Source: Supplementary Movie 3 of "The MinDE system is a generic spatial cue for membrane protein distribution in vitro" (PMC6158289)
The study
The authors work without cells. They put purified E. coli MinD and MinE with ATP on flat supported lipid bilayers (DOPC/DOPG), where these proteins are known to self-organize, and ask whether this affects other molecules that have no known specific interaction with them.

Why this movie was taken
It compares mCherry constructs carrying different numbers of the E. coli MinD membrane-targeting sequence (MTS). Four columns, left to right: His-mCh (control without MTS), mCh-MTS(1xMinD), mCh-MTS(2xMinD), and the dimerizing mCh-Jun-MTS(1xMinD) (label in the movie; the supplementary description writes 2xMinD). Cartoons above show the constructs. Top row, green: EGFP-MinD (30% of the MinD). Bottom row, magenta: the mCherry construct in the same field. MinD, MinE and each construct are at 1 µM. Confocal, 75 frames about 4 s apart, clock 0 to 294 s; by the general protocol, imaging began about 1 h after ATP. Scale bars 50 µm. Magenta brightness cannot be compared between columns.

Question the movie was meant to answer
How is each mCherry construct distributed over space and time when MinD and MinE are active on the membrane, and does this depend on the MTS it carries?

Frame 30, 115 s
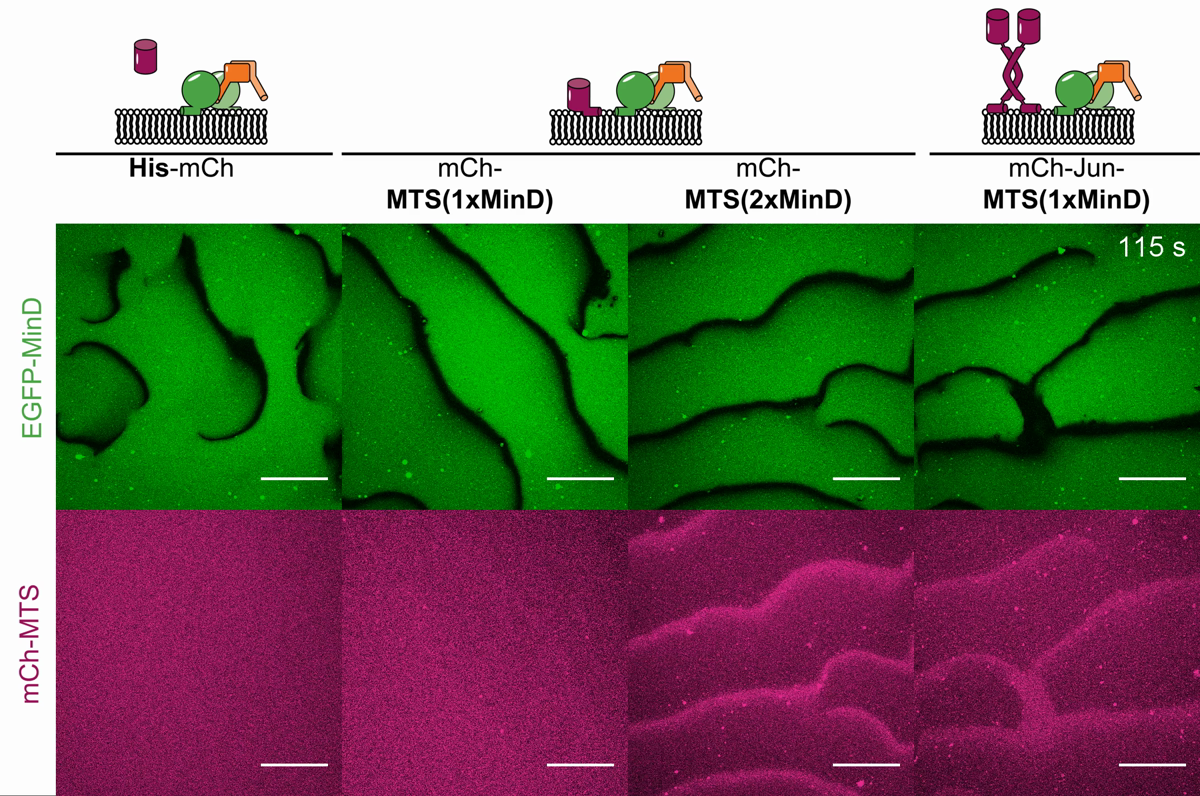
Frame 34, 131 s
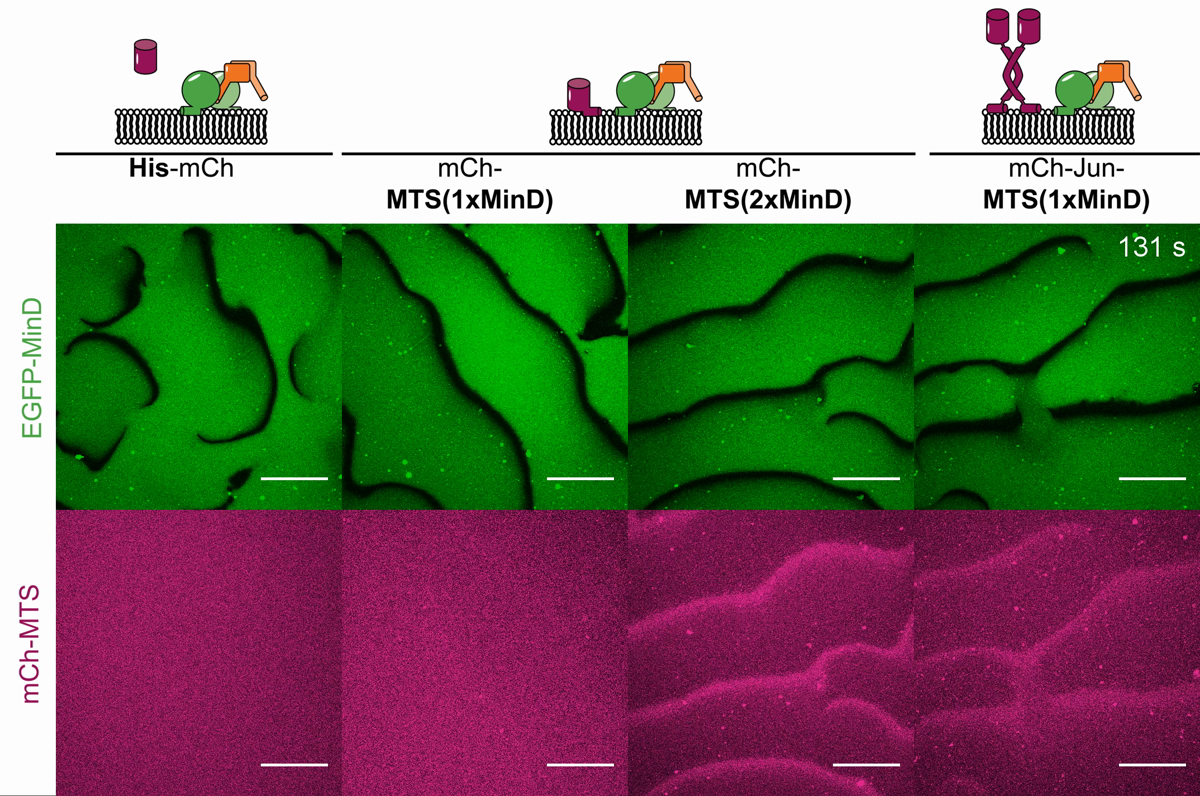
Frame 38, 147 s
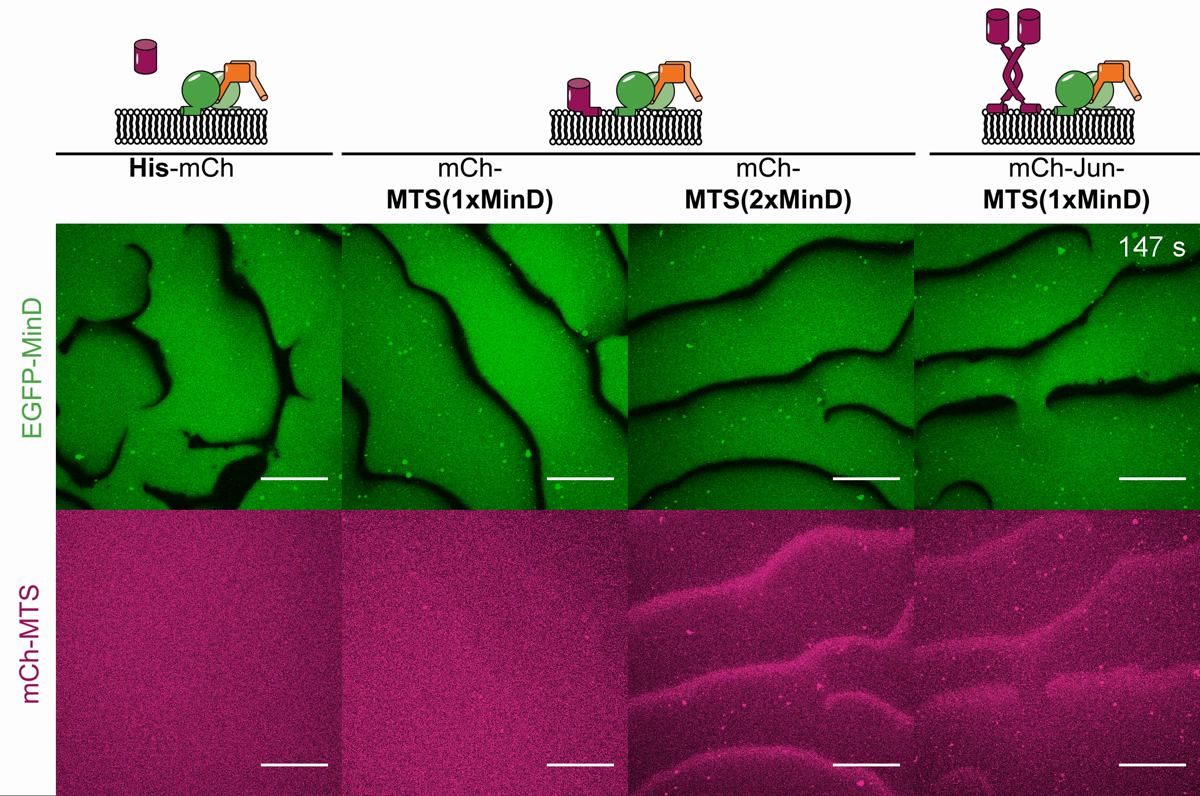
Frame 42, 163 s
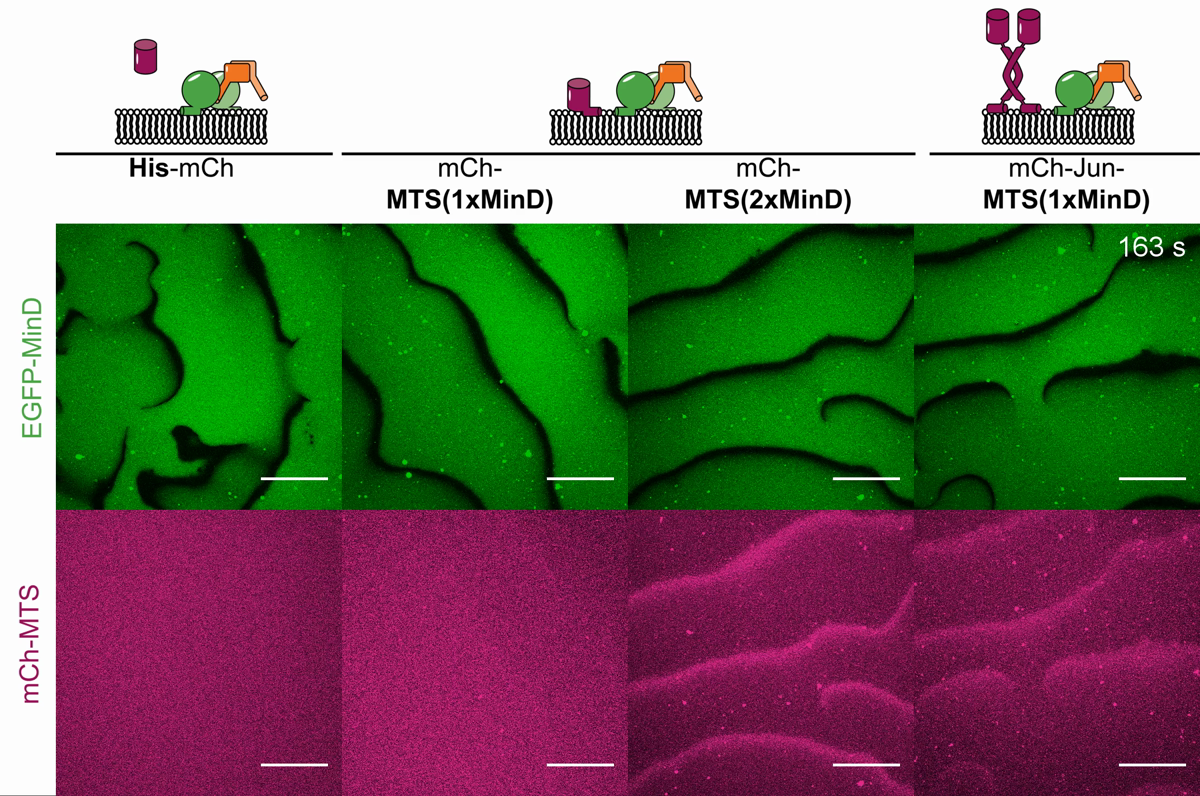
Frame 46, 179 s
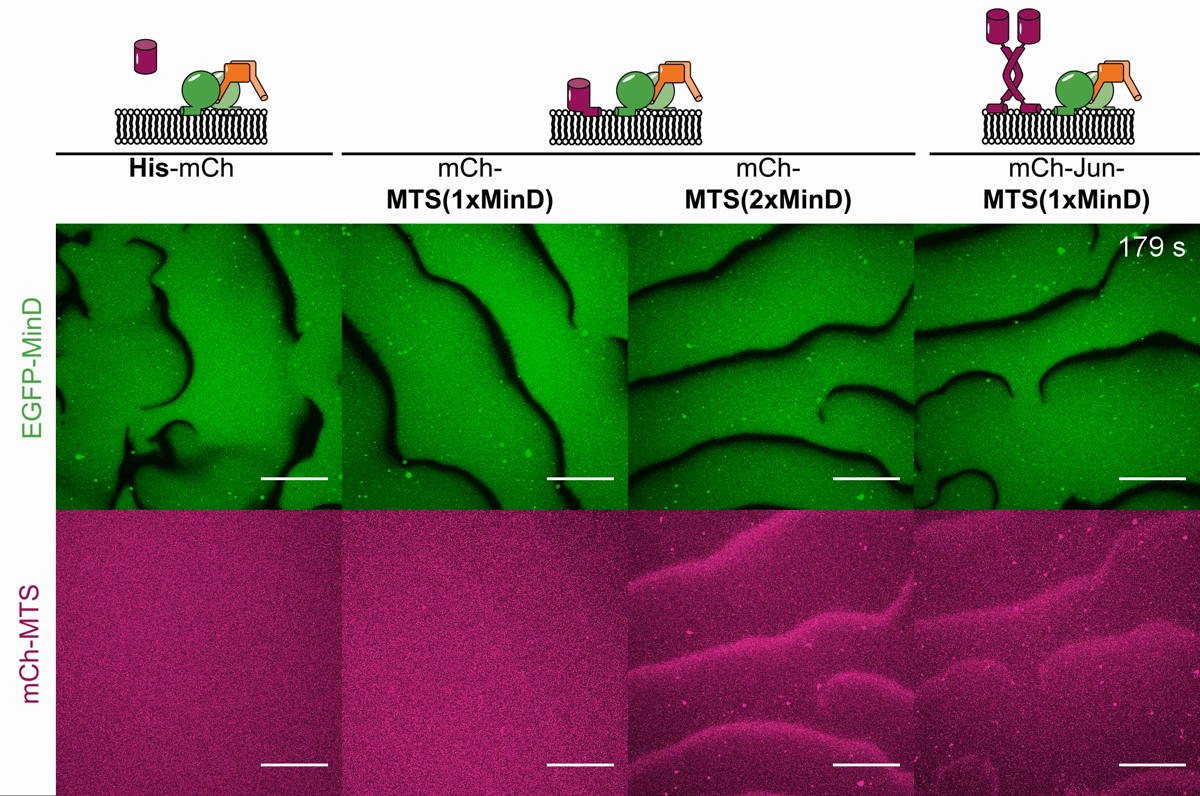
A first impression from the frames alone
MinD release ahead of a front starts at the same fixed membrane sites in successive waves. Seen: small MinD-free spots open just ahead of the middle 1xMTS front at 107-115 s. By eye, spots reappear at nearly the same two places at 227-231 s, about one wave period later. At least one of these places seems to coincide with a fixed bright EGFP-MinD speck visible in earlier frames. In the His-mCh field the lower clearing starts as a small spot at nearly the same place at 123-131 s and again at 274-282 s. The notes treat these spots as local release getting ahead near a threshold. Repetition at fixed sites suggests instead that membrane heterogeneities (specks, defects, patches with locally more MinE or anionic lipid) seed release. Inference: patchy release may be heterogeneous nucleation rather than noise.

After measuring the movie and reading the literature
A few fixed specks lose MinD early
On an artificial membrane swept by MinD/MinE protein waves, 8 of about 290 small fixed specks were seen to lose MinD around them a few seconds before the wave front arrived, and to do so again in the next waves; why is unknown.

Tests that could not be run come first: MinE and lipid are not labelled, so no cause can be tested, and no other movie gave a significant repeat (Movie 1: 5/956 speck v 0/384 random pairs, p=0.18; Movies 2 and 4 no excess).

MinD normally leaves the bilayer at the rear of its wave, as MinE stimulates its ATPase (established). The first reader saw small MinD-free spots opening ahead of the dark band and thought they return at fixed places. In the 1xMTS field this is right. Small dark rings open around persistent bright EGFP-MinD specks just before the band reaches them, and open again one period later, some in all three waves. Eight of 291 specks were picked out this way: five in 1xMTS, two in Jun, one in His, none in 2xMTS. Their rings lose MinD 0.7-2.4 frames (about 3-9 s) before their surroundings; random points give 0.01 +- 0.18.

These sites were chosen for large leads, so the test is the pooled count: 11 of 424 speck pairs from successive waves were early both times, against 2 of 1620 random pairs (p about 1e-6). The threshold was set after viewing and pairs from one speck are not independent, so the p value is optimistic. The fields do not drift, and at seven sites tested the ring is fully covered between waves (1.02-1.06), which argues against permanent holes and fixed image halos.

Several results narrow the claim. Most specks do nothing; their mean lead is 0.00-0.10 frame and brightness does not predict it. Successive leads also correlate at random points, so front geometry contributes. A strict requirement for an intact bright ring outside the dark one passed at only three of seven sites. Strictly isolated holes did not recur in His (0 of 11), though that detector also missed the visible 1xMTS cases. The His lower clearing opens 12 px (about 9 um) apart in its two waves: the same neighbourhood, not the same site.

Best explanation: at a few sites a fixed heterogeneity, perhaps a vesicle, aggregate or small defect, advances MinD release (0.7). That is inferred from recurrence. Its identity, and any role for MinE or lipid charge, is untested, and nothing shows that it steers the waves.

Supplementary Fig. 7, Figs 1 and 7, and the passages found in text, supplement and review file do not report it. The nearest Min paper opened, PMC6117030, treats membrane geometry. Heterogeneities that seed waves are a familiar kind, so what is new is a modest Min example.

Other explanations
1. Random release near threshold: disfavoured at the few recurrent sites (11/424 v 2/1620), about 0.1; NOT excluded for the His lower-edge clearings (12 px apart).
2. Front geometry: fronts return on similar paths and random points also correlate (rho 0.21-0.37), so it explains part of the map correlation (r 0.26-0.52) and broad bands, but not small rings on specks. About 0.1 as sole cause.
3. Image artefact (speck light, normalisation, compression halo): static speck light biases arrival at speck centres. A fixed halo is disfavoured because ring/outer is 1.02-1.06 mid-cycle and neighbouring specks lack it. About 0.1.
4. Permanent bilayer hole in the ring: against; a sub-resolution hole under the speck is not excluded.
5. Floating vesicle: explains Movie 1 site A, not fixed sites.
6. Mechanisms under the best explanation, all untested: vesicle or aggregate holding extra MinE, altered lipid charge or curvature, local competition for MinD. Only one of five 1xMTS sites has a clear mCherry speck (z 4.3), so mCherry aggregation is not required.

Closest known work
Nearest Min paper opened: PMC6117030 (keyword passages only): a model in which membrane geometry and patterned patches steer Min waves. Same: membrane non-uniformity shapes Min dynamics. Different: large designed geometry, no early MinD release at micron-scale specks in passages returned.
PMC6158289 (source; opened): same data, not reported.
PMC8155659 (opened at keywords): order of MinD binding, MinE recruitment and detachment in waves; no specks.
PMC5473585 (opened at keywords): MinE membrane-targeting mutants; no local seeding.
PMC8479871 (seen in search only): curvature pins and guides membrane waves in cells.
PMC10110617 (seen in search only): simulated membrane deformation alters waves.
Established knowledge, not opened: impurities nucleate or pace waves in excitable and oscillatory media.
Left as new: only the Min example, recurrent early MinD loss at a few fixed specks. The search was limited, and key Min papers outside it were not read.

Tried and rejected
A check hole detector: included the magenta edge and was insensitive; used only for His coordinates. A check arrival map: biased by speck light in the normalisation; replaced in a check, still biased at speck centres. A check strict isolated holes: no recurrence (0 of 11 in His) and failed its positive control in 1xMTS. Average speck effect: absent. 'Brighter specks act more': rejected (rho -0.02 to -0.39), although one of the four brightest 1xMTS specks, (185,63), did lead (0.83, 1.12, 0.42). Strict halo with intact outer ring: 3 of 7 sites only. Movies 2 and 4: no excess. Movie 1 site A: floating object. Not run: a permutation by speck rather than pair, a preset threshold, or registration on the raw stack; the tool calls were used up. Not possible here: lipid and MinE labels, cleaner bilayers.

